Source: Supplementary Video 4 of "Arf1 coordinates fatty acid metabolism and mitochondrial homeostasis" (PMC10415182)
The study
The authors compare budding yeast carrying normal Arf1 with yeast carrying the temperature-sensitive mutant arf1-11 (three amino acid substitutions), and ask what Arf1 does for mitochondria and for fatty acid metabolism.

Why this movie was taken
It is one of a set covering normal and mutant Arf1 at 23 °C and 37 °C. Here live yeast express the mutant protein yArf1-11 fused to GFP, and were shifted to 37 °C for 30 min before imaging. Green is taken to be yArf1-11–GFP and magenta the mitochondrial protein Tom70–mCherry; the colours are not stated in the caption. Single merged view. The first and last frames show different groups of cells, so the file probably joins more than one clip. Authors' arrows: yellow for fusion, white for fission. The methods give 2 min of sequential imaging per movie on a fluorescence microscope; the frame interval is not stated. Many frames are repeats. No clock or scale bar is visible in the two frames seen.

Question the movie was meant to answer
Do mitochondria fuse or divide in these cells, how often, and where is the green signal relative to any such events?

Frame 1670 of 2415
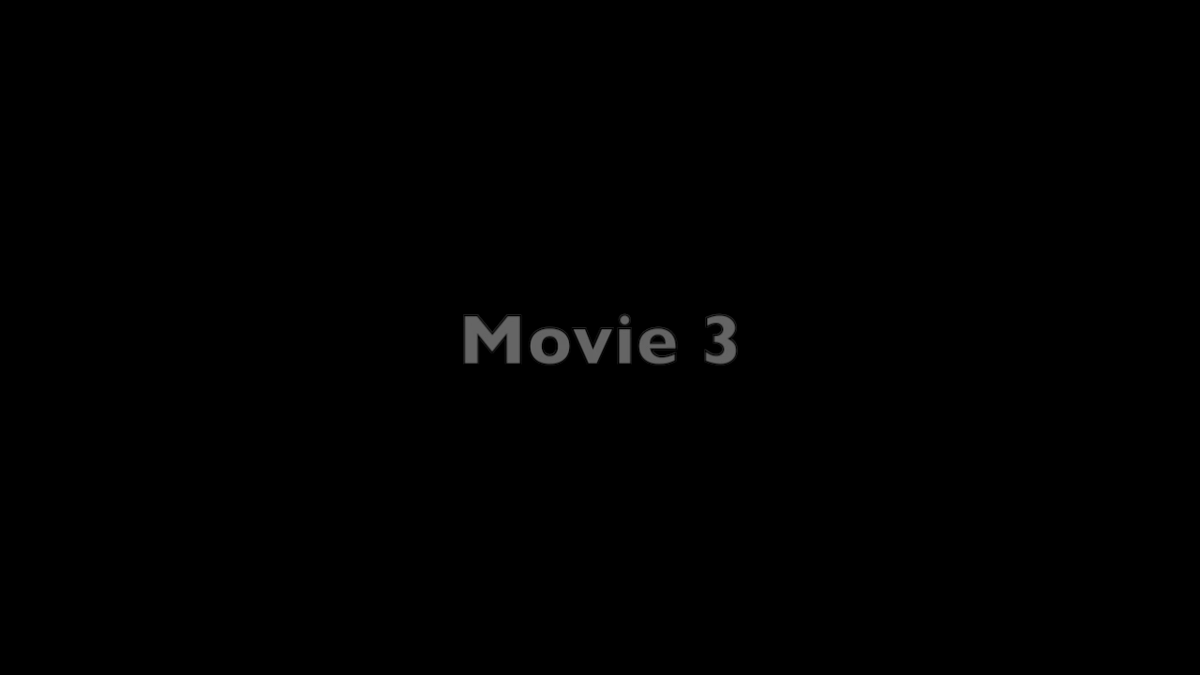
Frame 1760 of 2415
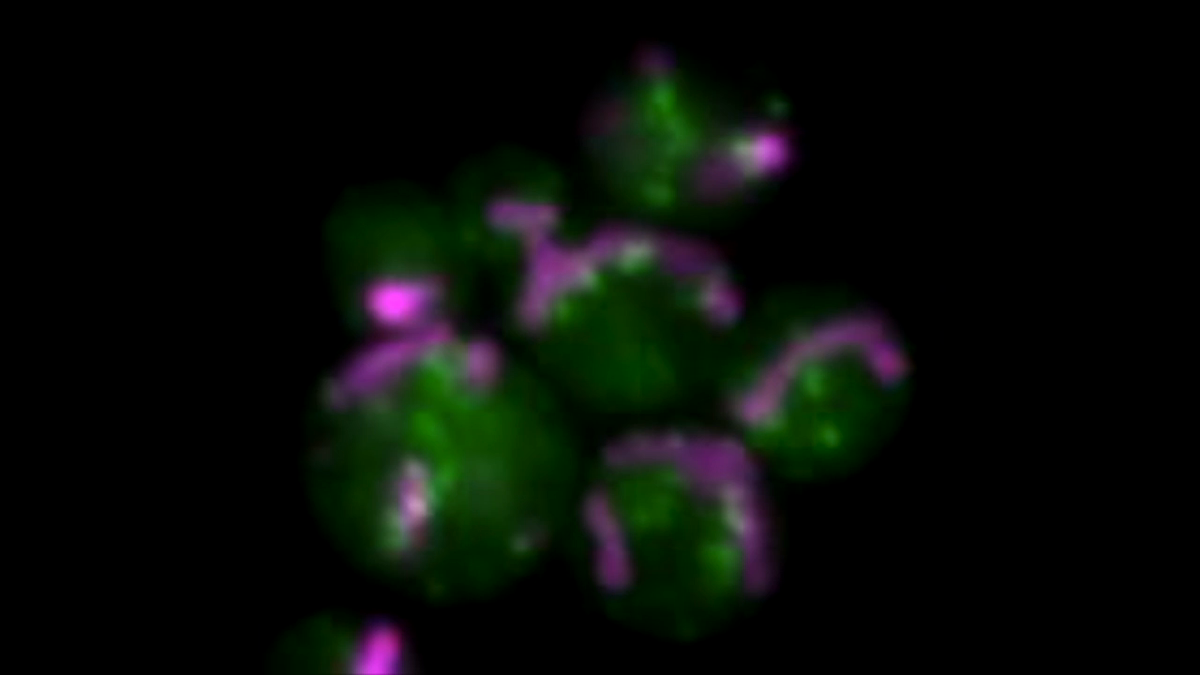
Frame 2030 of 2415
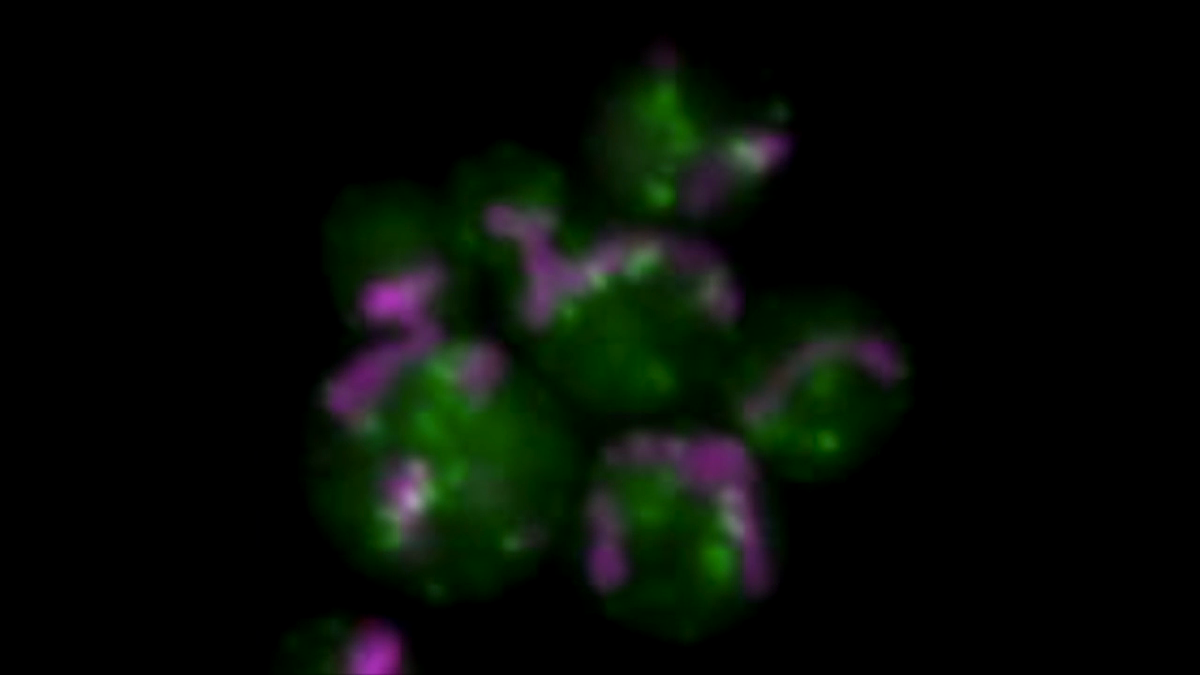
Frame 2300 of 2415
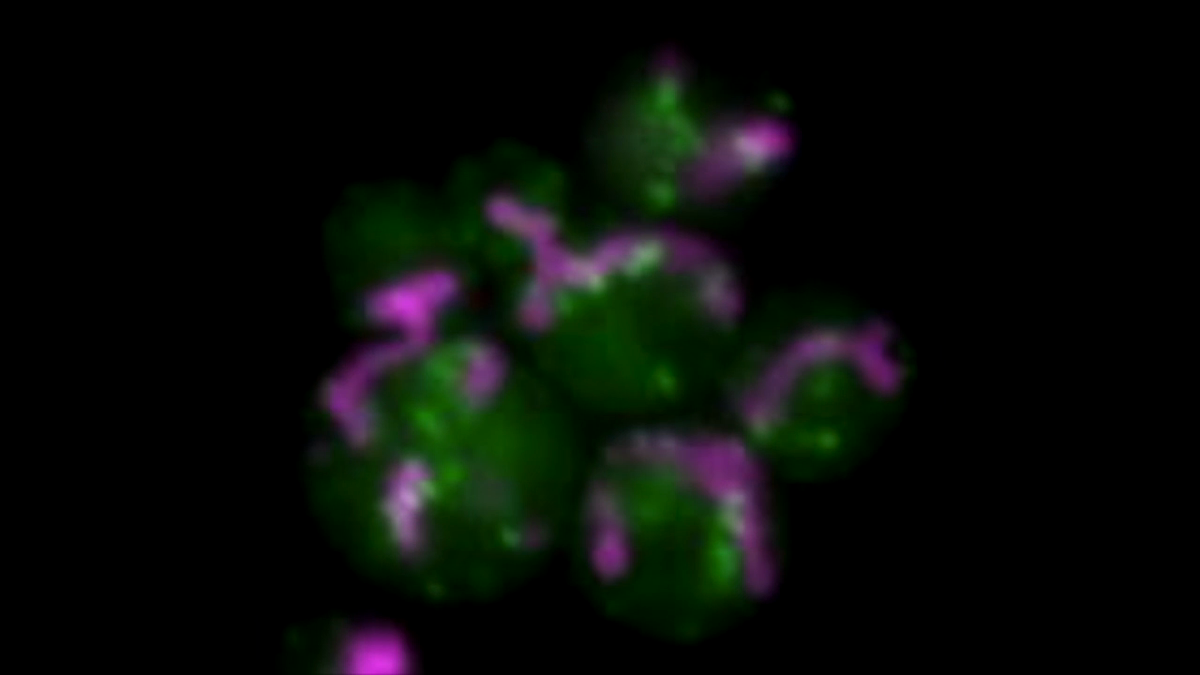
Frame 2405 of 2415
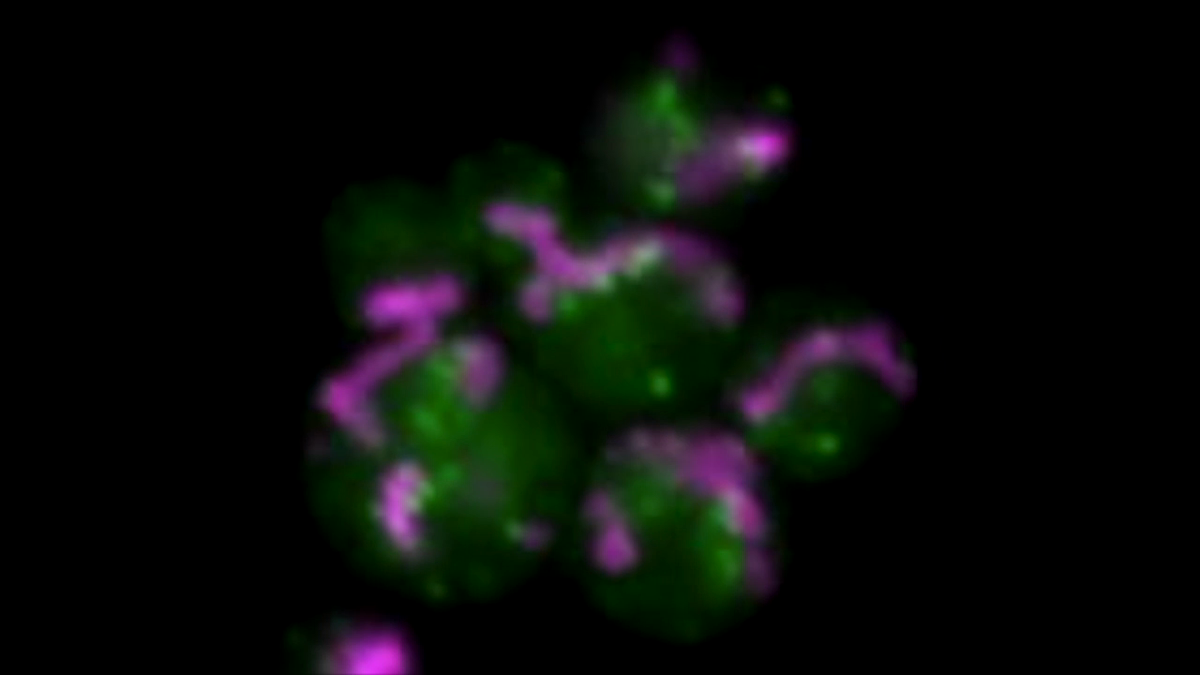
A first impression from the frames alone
Unmarked constriction: one limb of a branched mitochondrion becomes a knob on a narrower stalk beside an Arf1-11 punctum. Seen: through about 2161 the lower limb is a smooth, evenly wide continuation of the Y-shaped Tom70 tubule. From 2222 its end bends and swells, and by 2283-2405 it reads as a rounded knob joined by a narrower neck, with an Arf1-11 punctum next to it. The knob does not detach before the clip ends, and the notes do not describe it. Established: yeast fission is driven by Dnm1 at sites that are usually already narrowed, often at ER contacts. Inference: this is the best place in the file to look for an early fission intermediate, and it would mean arf1-11 cells at 37 °C can at least begin constriction. It occurs while Tom70 brightens across the group, so a limb returning into focus at a tilt could mimic it.

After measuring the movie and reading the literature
A brief shallow waist, not shown to be fission
One arm of a branched yeast mitochondrion briefly looks slightly pinched and then largely evens out, by an amount that other arms in the same picture also reach without dividing.

What cannot be tested comes first. This is a single-plane merged view without a Dnm1 or ER marker, so neither the cause of the waist nor whether the limb would later divide can be settled. One test went against my first reading: the neck is not deeper when the image is blurrier. Whole-Y Tom70 sharpness is unrelated (rho -0.09), and limb Tom70 and several green regions trend the other way. I therefore no longer name focus drift as the cause.

What is seen, in 1 limb of 1 cell: the lower limb of a Y-shaped mitochondrion looks like a knob on a thinner stalk at about 2191-2351. Over 44 distinct originals, the neck-to-flank intensity averaged 0.935 before 2160, 0.886 from 2171 to 2351 (minimum 0.78), and 0.950 afterwards. Width went 0.991, 0.925, 0.944. A second path gave the same pattern, with width not recovering (0.99, 0.93, 0.93), and the early-middle difference exceeds frame noise, though frames are not independent. So a shallow waist is real as an image change, intermittent, and mostly reversed in intensity. A shallower one came at 1856.

Is it the start of fission? It never reaches marked-fission depth in 0 of 44 originals; 2 of 2 marked sites in Videos 2 and 3 fall to 0.14-0.28. Nor does it stand out: 5 of 5 accepted comparison arms in the same clip dip to 0.80 or below at some time, and 4 of 5 match its width change, with the caveat that some include bends or gaps. The upper limb of the same mitochondrion reaches 0.68 at 2201. Against me, both marked sites carried shallow necks before dividing, and the Video 3 neck recovered before its split. Reversal therefore does not exclude later division, and I leave 5% for it and 25% for a real reversible constriction.

The green punctum is found in 44 of 44 originals and hardly moves, so its position beside the neck is no evidence that it acts there.

The paper reports few but some fissions in these cells (Fig. 1i) and mostly globular mitochondria (Fig. 4h); it does not show this limb in Figs 1, 2, 4 or Extended Data Fig. 1. The nearest paper I opened, PMC5472732, describes reversible constrictions in mammalian cells; stable or arrested forms are known in budding yeast. Nothing is left that one limb can establish as new.

Verdict: appearance partly confirmed; fission reading not supported; low priority.

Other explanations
(1) Real, reversible constriction, beading or unproductive site, about 25%. For: intensity and width both shift in the middle window, outline concave at 2336, better sharpness goes with deeper dips. Against: neighbours do the same; no Dnm1, ER or z data. (2) Early stage of a fission that would complete after the clip, about 5%. For: both marked fission sites had shallow necks beforehand, and the Video 3 neck recovered before it split, so a shallow or recovering neck does not exclude later division; width not fully recovered. Against: no progressive deepening, no detachment in the clip. (3) The Arf1-11 punctum causes the neck, below 2%. For: proximity. Against: it is present from the first original without a neck and does not move to it. (4) Repeats or compression: repeats excluded; blur limits depth but would not alone give a multi-original change.

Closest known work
Nearest that I opened: PMC5472732 (passages): spontaneous, repetitive, reversible focal constriction and bulging in neurons and other cell lines; same reversibility, but inner compartment, mammalian, resolved. PMC9410301 (passages): few spontaneous transient constrictions in Aspergillus lacking DnmA or FisA. PMC12215465 (passages): stable Dnm1-mediated constrictions in respiring budding yeast. PMC11423663 (passages): arrested Dnm1-positive constrictions in yeast atg44Δ. PMC10415182 (source, passages and figures): same strain and movie set, fission counts only. Left as new: only that one limb in arf1-11 at 37 °C does something similar, without a marker; that is not enough to claim a new case.

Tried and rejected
My own first reading, focus or tilt drift as the likely cause: the sharpness test did not support it, so 'artefact' is withdrawn. The 'not real' label applies to a fission-like, deepening constriction; the shallow waist itself is measurable. Correction: the upper limb minimum of 0.68 is at frame 2201, not 2216. First row-by-row trace picked up the junction shoulder. Straight-band profile showed the same 0.84-0.86 lows at 2231, 2246 and 2336. Lower-cell-left and right-cell paths in a check, and right-cell again in a check, gave about 0.1-0.4 because endpoints fell on dim signal; discarded. Lower-cell-left in a check (0.89) ends partly off the tubule and is also discarded; had I kept it, the count would be 5 of 6. First crop missed the limb.

